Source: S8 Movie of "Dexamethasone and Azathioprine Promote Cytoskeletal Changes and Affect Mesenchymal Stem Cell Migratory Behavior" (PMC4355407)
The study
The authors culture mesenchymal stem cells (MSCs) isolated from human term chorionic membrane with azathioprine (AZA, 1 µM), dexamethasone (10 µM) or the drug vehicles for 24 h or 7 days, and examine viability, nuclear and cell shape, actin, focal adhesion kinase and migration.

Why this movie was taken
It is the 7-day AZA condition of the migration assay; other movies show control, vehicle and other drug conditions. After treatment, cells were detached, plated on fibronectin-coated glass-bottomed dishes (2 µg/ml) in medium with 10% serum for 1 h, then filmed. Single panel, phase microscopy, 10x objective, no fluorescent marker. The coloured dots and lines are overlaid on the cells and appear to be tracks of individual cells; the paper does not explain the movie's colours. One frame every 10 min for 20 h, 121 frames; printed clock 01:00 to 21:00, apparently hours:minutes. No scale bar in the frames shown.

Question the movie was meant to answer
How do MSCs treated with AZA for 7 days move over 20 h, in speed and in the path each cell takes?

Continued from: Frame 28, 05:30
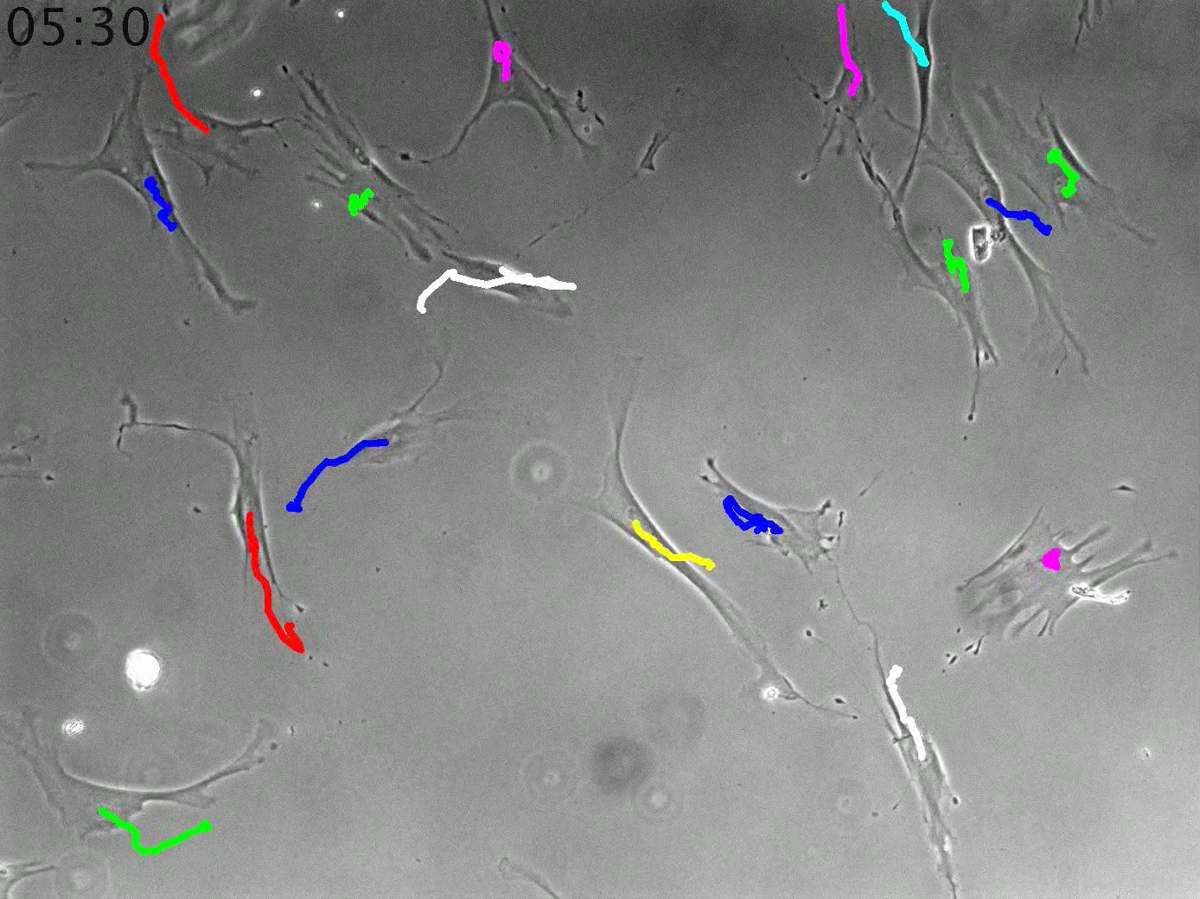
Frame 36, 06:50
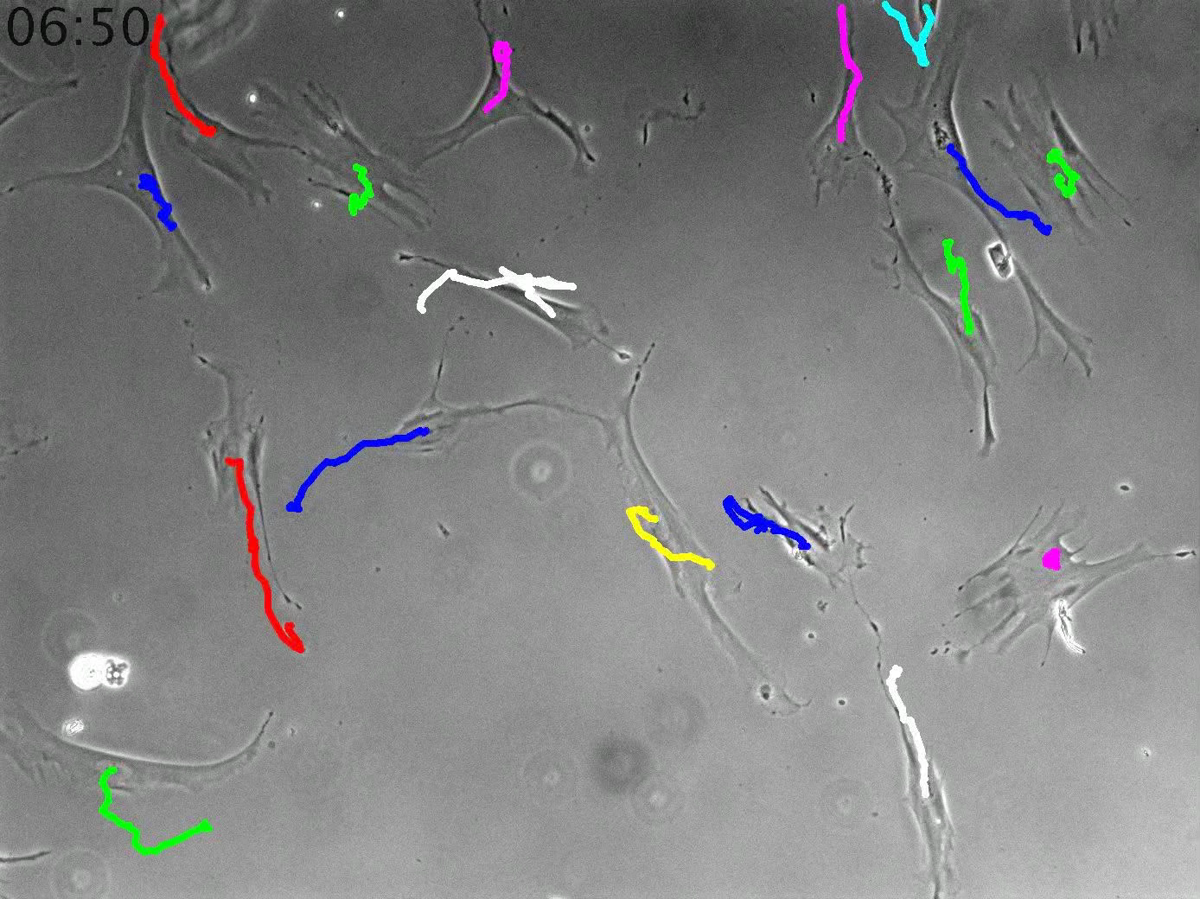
Contractility is now clearing side branches, and several cells are running into neighbours. The red-tracked small cell kept its body moving until about 06:00 while a new process grew ahead. Its older, bent leading process ended in a rounded, bright tip by 06:10–06:20, then collapsed to the body by 06:40. Probably the tip's adhesions yielded and its cytoplasm was pulled in; the tip I had thought anchored gave way. The body then slowed and jogged sideways, its thin tail still attached.

The clear traveller turned its lamella into a long, slender process that reached the broad central cell by 06:40–06:50, and its body followed. Its side process thinned to a broken thread.

The former steady crawler's process met the central cell's tip at about 06:10; by 06:20 the crawler's contacting end had shrunk to a thread with a bright bead, while new small lamellae opened beside it and its body still crept forward. The central cell's body had already stopped and turned aside by 06:00, when the two tips were still just apart, and ruffles had opened along its rear from 05:50. So the collapse of the crawler's tip fits a local contact response, but the central cell's reversal probably began without one. The right-hand ribbed cell still stays put.

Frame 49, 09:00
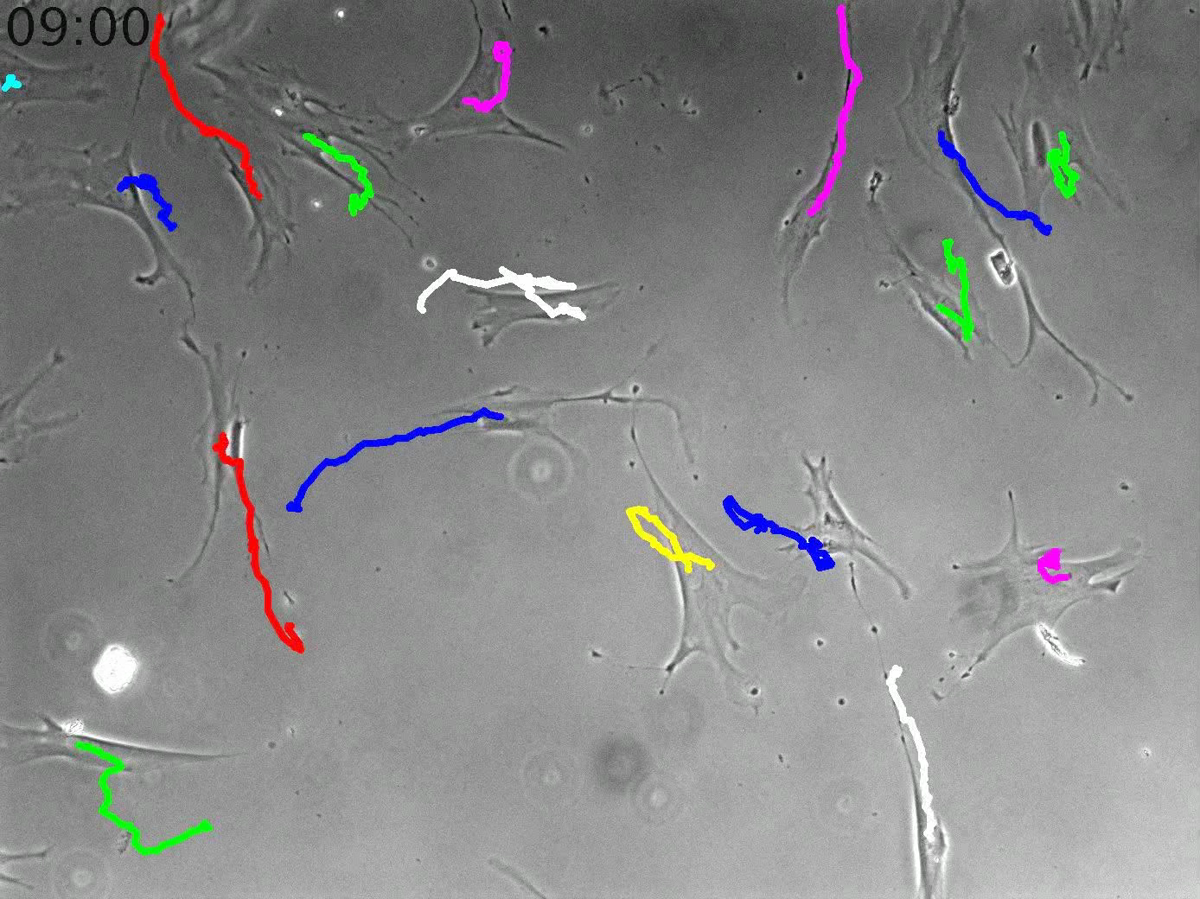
The cells are mostly giving up directions they had established, and contact explains only part of this. The broad central cell's body kept backing away from the meeting point, while its opposite end opened a wide, thin lamella by 08:20. Its contacted end thinned to a thread, so its looping track gives little net displacement. Its turn had begun as its tip neared the neighbour rather than after a clear touch, so contact may have reinforced a reversal already under way. The clear traveller advanced until about 07:30, then slowed to roughly a third of its pace; its leading process nevertheless extended past the central cell's tip, so contact did not stop protrusion.

The red-tracked small cell lost its old tail by 07:30, leaving remnants, yet grew a new process back along its route. Its body stalled between opposing ends, so losing the tail was not enough to free it.

The lower-left cell's curved process straightened by 07:30, probably a tip release under tension; its body later shifted away. The upper-left ribbed cell has now travelled, so such anchorage is temporary.

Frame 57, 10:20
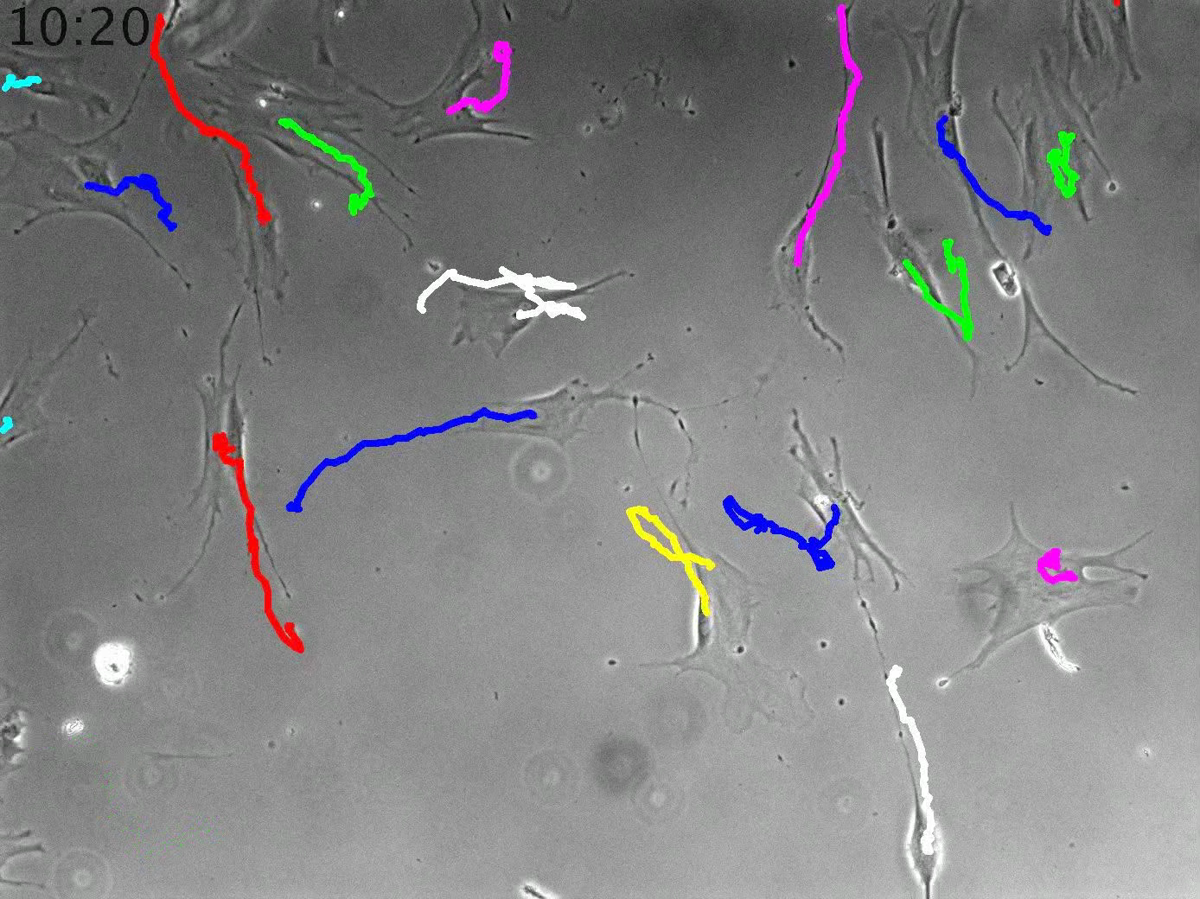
Adhesion failure and front switching dominate now. The lower-left cell drifted slowly away from its long process, which stayed extended until 10:10; within the next 10 min its spread body vanished, leaving a faint line where the process had ended and a compact, granular mass at the edge of view. Probably stretched adhesions gave way and actomyosin recoiled the cell, leaving a retraction fibre, although complete detachment or death cannot be excluded.

The broad central cell has turned its opposite lamella into a real front: its body moved toward it, mostly after 09:40, while that sheet spread further, and its old front is now a fine thread. The late spreader also turned sharply at 09:00–09:40, its body following processes it had raised to one side. The clear traveller moved on until about 09:50, then halted as its long leading process thinned to beads and a broader lamella formed near its body.

The red-tracked cell remains stalled. The process at its other end met one from the descending cell above it at 10:00–10:10; by 10:20 the tips had parted and the other cell's process was thinning, which fits a brief contact response. In contrast, the long-tracked cell at the upper right kept its direction through a brief forking of its front, so persistence varies widely among AZA-treated cells.

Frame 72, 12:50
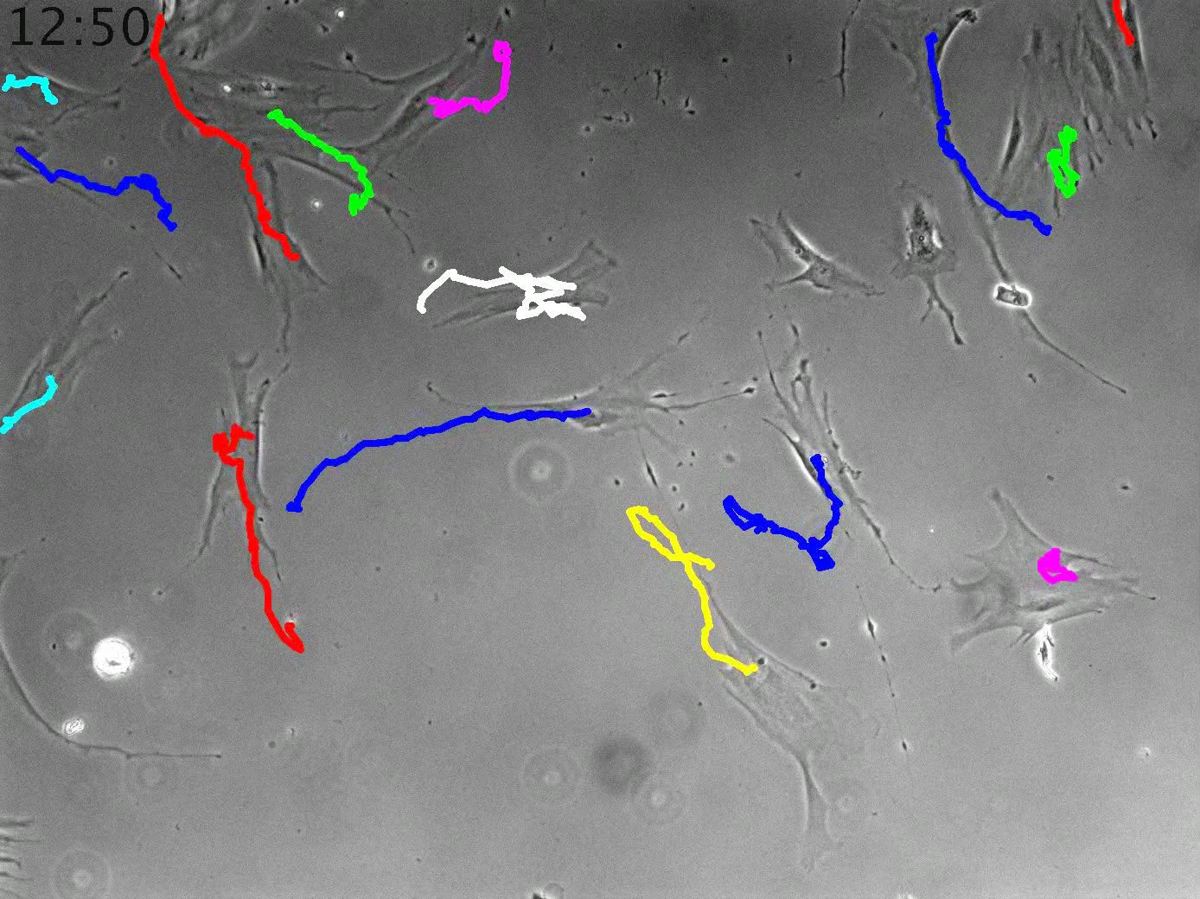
Two neighbouring cells at the upper right appear to pass through mitosis, which interrupts their migration. The long-tracked cell was still advancing at 10:40, then drew into a spiky body by 11:10 and was a phase-bright sphere by 11:30; its neighbour, still a spindle at 11:10, was round by 11:40. Thin threads stayed attached, probably retraction fibres that guide respreading. Both were two-lobed by 11:50, as expected in late mitosis and cytokinesis, and flattened again by 12:50. Daughters are not clearly separate, so transient rounding remains possible. Both tracks end before rounding. If this is division, seven days of this antimetabolite has not fully blocked cycling.

The broad central cell's body follows its new front, which narrowed to a long process while its rear thinned. The clear traveller's body stood still until about 11:10, then resumed. Its leading process met the cell ahead, the former late spreader, by 12:00, just as that cell's body came up toward the same place; it was branching by 12:50, again without protrusion stopping.

At the lower left, a process regrew from the edge and reached the old faint line by about 12:10. If it is the recoiled cell, it survived.

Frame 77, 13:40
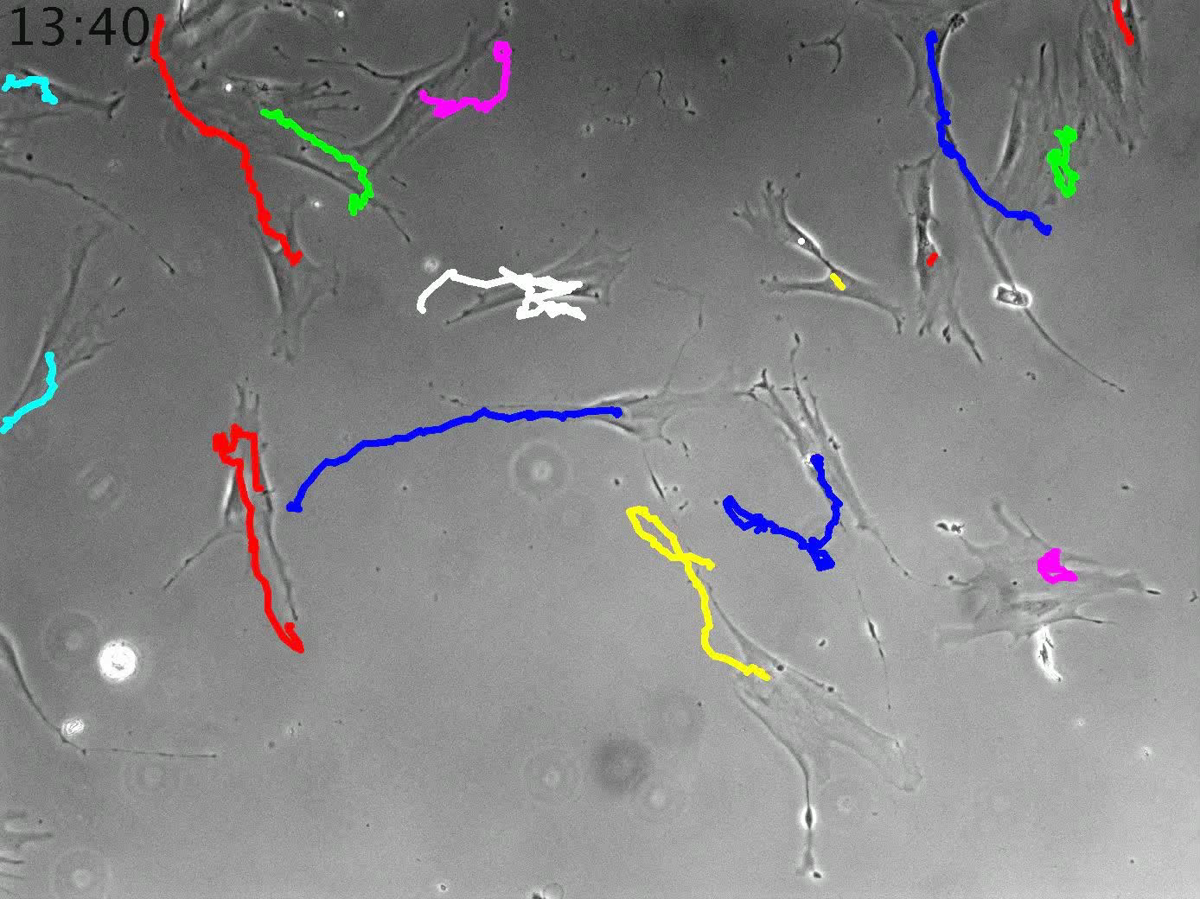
One cell of a facing pair turns back while the other only pauses. At 12:50 the slender leading process of the cell above nearly touched the stalled red-tracked cell's forked end. By 13:10 that fork had drawn in and the red-tracked body had started back along its old route, following a process that had regrown along the thin strand left by its former tail. The upper cell's process stayed in place, and by 13:30–13:40 had spread into a pale lamella, while its body barely moved. The withdrawal may be a contact response, but no touch is resolved and the stalled cell already had a competing rear front.

The broad central cell's long front collapsed to a beaded thread by 13:10, and a thin sheet spread beside it; protrusion has shifted sideways while the body has barely moved.

At the upper right, both rounded-and-respread cells have become more clearly paired: one has two spread bodies joined by a narrow neck, the other is elongating apart, less distinctly. New tracks start on one part of each. This strengthens division over transient rounding, though separation is incomplete.

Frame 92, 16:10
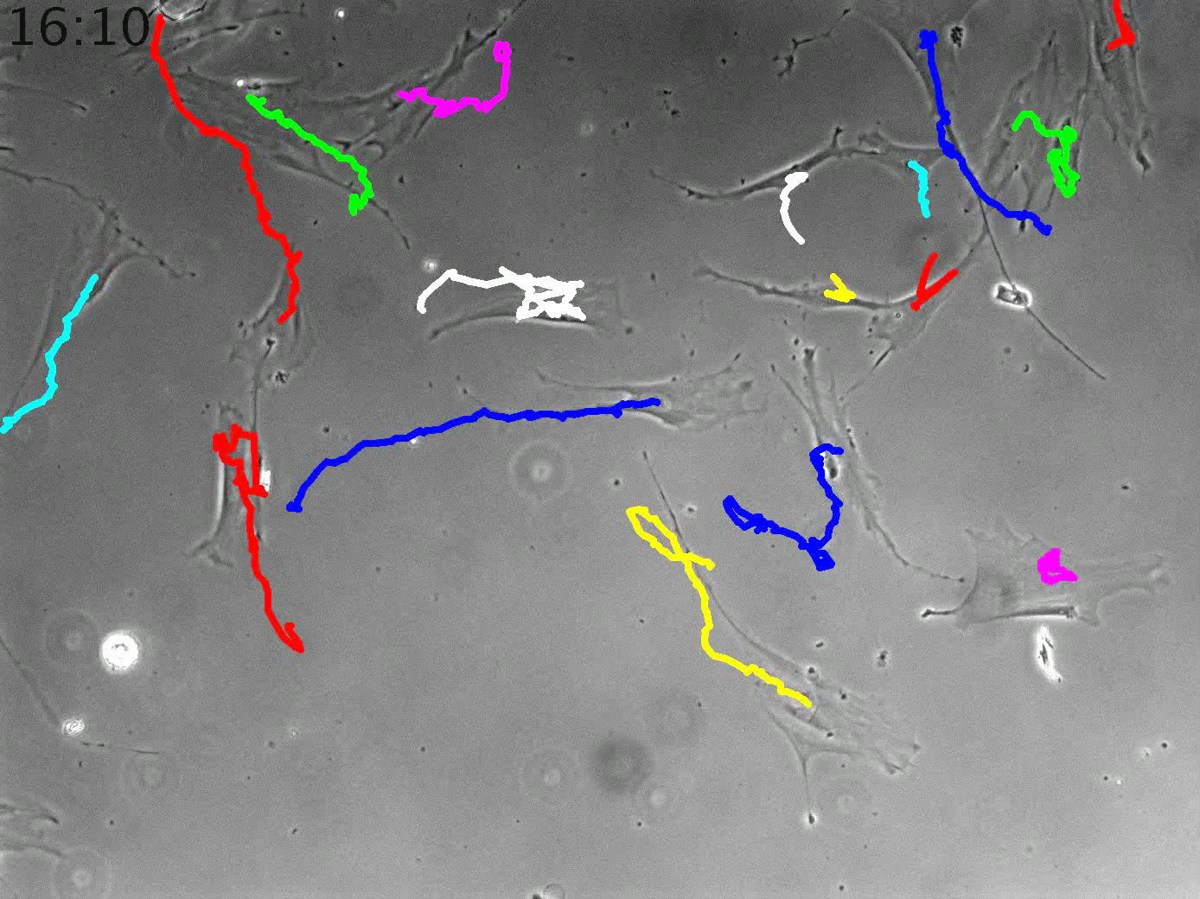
The two pairs at the upper right have completed separation, so four daughters now migrate independently, and I can drop transient rounding as the likely explanation. In one pair the neck thinned to a thread at 14:00 and was gone by 14:10; the strand in the other was gone by 14:30, consistent with abscission as the daughters pull apart. At least two cells therefore divided after seven days of AZA. One daughter of each pair moved far until about 15:10, while their sisters hardly moved. One from each pair lined up end to end by 14:30, and the other two joined tips by about 15:40. Contact does not visibly set the pace: the faster lower daughter kept moving after lining up.

The clear traveller's body stood still from about 13:20 while its thin process held on to the cell ahead. That process faded and broke at 14:40–15:00, and the body crept forward from then as a broad lamella opened. The broad central cell shortened its beaded side branch and advanced toward its sheet, again showing one front winning.

The red-tracked small cell has shed its long lower process, yet its body hardly moved, so the reversal I described stalled. The cell above it kept advancing despite contact, weakening a simple contact-inhibition reading there.

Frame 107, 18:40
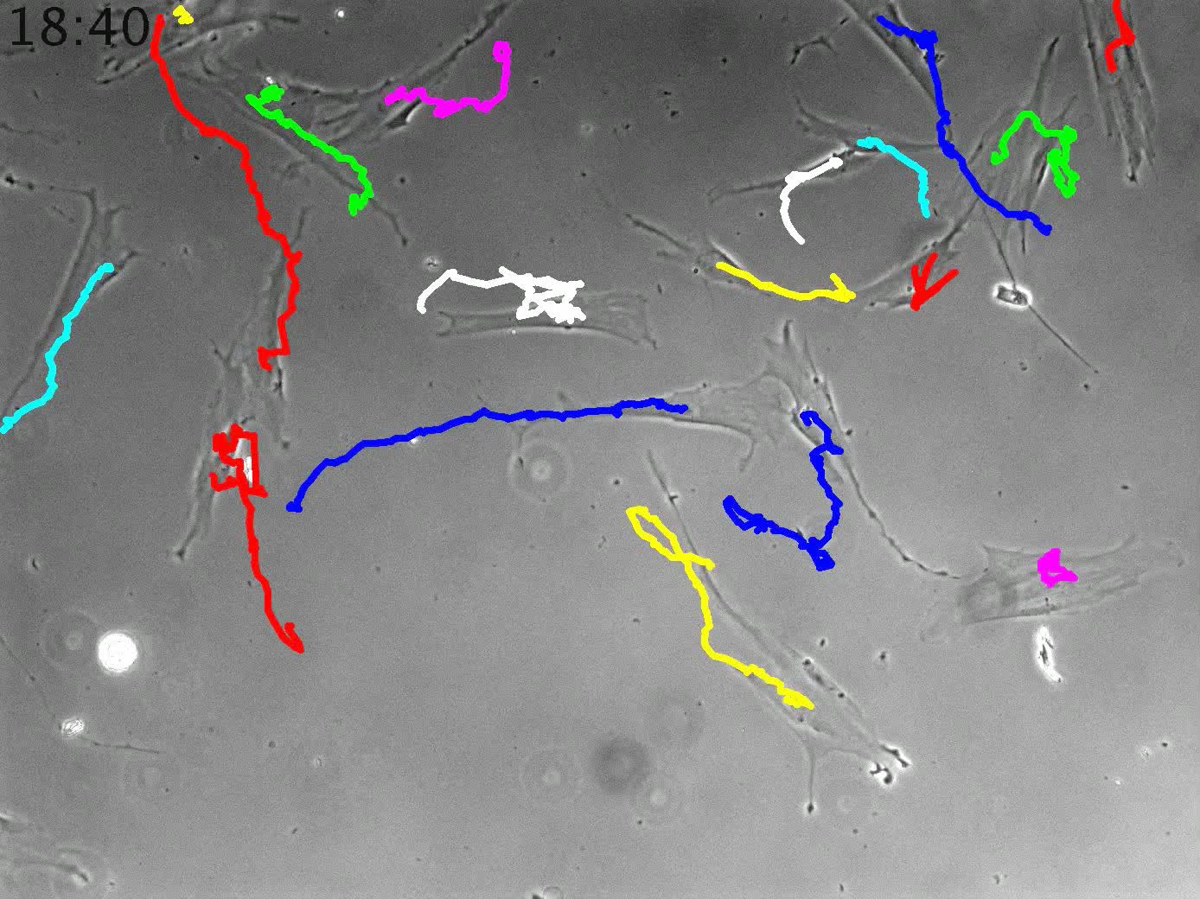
The daughters respond to contact in opposite ways, so contact alone does not set their direction. The lower outward-facing daughter leaves its tip-joined neighbour, its body following a front that repeatedly reshapes, while its rear thins to a strand; the other stays almost in place. The two above do the reverse: though their tips were already joined, their bodies approach and almost meet by 18:40, one moving mainly before 16:50, the other mainly at 17:00–18:00, toward the contact rather than away from it.

The clear traveller's broad lamella reached the cell ahead by about 17:50 and remains against it, probably overlapping, while its body advances only a little. The broad central cell's body stopped by about 16:30, before its wide front narrowed and forked at about 17:20–17:30; by 18:40 that front ended in bright, knobbed tips. No neighbour touches it, so adhesion failure or lost Rac-driven protrusion are plausible causes.

At the left, the descending cell now lies alongside the red-tracked cell, having slowed after about 17:00.

